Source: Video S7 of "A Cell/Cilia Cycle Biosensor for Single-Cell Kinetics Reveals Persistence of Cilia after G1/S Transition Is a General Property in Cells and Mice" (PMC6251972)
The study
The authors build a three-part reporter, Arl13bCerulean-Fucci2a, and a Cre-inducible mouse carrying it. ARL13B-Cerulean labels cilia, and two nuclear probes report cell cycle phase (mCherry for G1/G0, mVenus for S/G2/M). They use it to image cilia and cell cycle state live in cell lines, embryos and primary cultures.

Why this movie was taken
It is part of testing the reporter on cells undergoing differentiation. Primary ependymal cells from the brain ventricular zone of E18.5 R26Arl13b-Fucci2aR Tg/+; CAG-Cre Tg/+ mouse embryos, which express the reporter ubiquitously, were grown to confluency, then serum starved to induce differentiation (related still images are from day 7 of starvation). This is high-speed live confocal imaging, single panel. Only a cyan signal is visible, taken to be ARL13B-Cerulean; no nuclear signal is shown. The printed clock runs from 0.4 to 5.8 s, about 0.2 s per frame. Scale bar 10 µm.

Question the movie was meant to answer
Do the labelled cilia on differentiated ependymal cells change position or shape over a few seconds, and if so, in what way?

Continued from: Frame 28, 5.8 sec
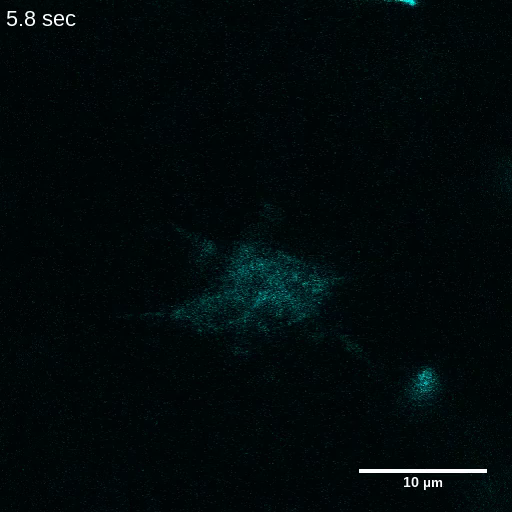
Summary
A differentiated ependymal cell appears to carry a tuft of motile cilia, which ARL13B-Cerulean outlines by marking their membranes. In ependymal cells generally, basal bodies anchor the cilia in the apical cortex while axonemal dynein slides microtubule doublets to bend the shafts and move cerebrospinal fluid.

Here the cilia changed pose in nearly every 0.2 s interval from 0.4 to 5.8 s. Strands several micrometres long appeared, turned and vanished, and some looked curved or hooked (1.2, 1.8, 3.6 s). Shafts parted to leave a cleft in the tuft (1.6, 2.8, 4.8 s) and then filled it again. They also splayed outward (3.2 s) and gathered into a compact mass (3.4 s). An outlying cilium alternated between an outward pose (2.8, 3.8, 4.4, 5.8 s) and a bent, crosswise one (2.2-2.6, 3.0, 3.6, 4.8 s) about roughly one place.

Similar tuft poses returned about every 0.65 s, at nearly the same rate in both halves of the recording. The tuft and a nearby compact spot stayed put, so the cilia moved while the cell did not drift noticeably. The tuft dimmed by about 17% and the spot by 5%, perhaps through bleaching or a slight focus change, but the pose changes were as large late as early. Active beating is the best explanation, although dynein itself was not tested.

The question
Yes: the labelled cilia change both position and apparent shape within 0.2 s, and they keep doing so for over 5 s. The movie answers this clearly for position, as the frames at 0.4, 1.4, 3.8 and 5.8 s show with the compact spot as reference. It answers only partly for shape: curved shafts at 1.2, 1.8 and 3.6 s suggest bending, but defocus, overlap and movement during the scan could contribute.

Repeated swinging in different directions with a steady rhythm fits active beating better than drift or irregular flow. At about five frames per second that rhythm is probably a faster beat sampled stroboscopically, so it shows regularity but not the true frequency or stroke form. One cell without unlabelled controls cannot show that motility is normal. In zebrafish Kupffer's vesicle, extra Arl13b lengthened cilia and reduced beat amplitude without changing beat frequency (PMC5383854).

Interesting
1. Several parts of the tuft share the 0.65 s apparent rhythm, including the middle and the flank facing away from the compact spot, where a thin strand reached out at 0.6, 1.2 and 5.8 s. Many cilia may therefore beat at one stable frequency, perhaps coupled by the fluid between them, while differing in phase or axis. Confidence is moderate for the shared rhythm and low for its cause: with 0.2 s frames, true rates such as 8.5, 11.5 or 21.5 Hz would look alike. Imaging at 200 frames per second or more, with basal foot staining for orientation, would test this.

2. The outlying cilium lies apart from the tuft and does not detectably share its rhythm, although its signal is faint. Its basal body may lie outside the main patch, as in incomplete basal body clustering, or it may belong to a neighbouring cell. Confidence is moderate that it is separate and low about the cause. Live centrin imaging with ZO-1 staining of cell borders would distinguish these.

3. The compact spot stays still beside beating cilia. It could be a primary cilium on a less differentiated cell, an immotile cilium or a membrane clump. Its stillness is fairly certain, its identity is not. A z-stack, then acetylated tubulin, γ-tubulin and FOXJ1 staining, would identify it.

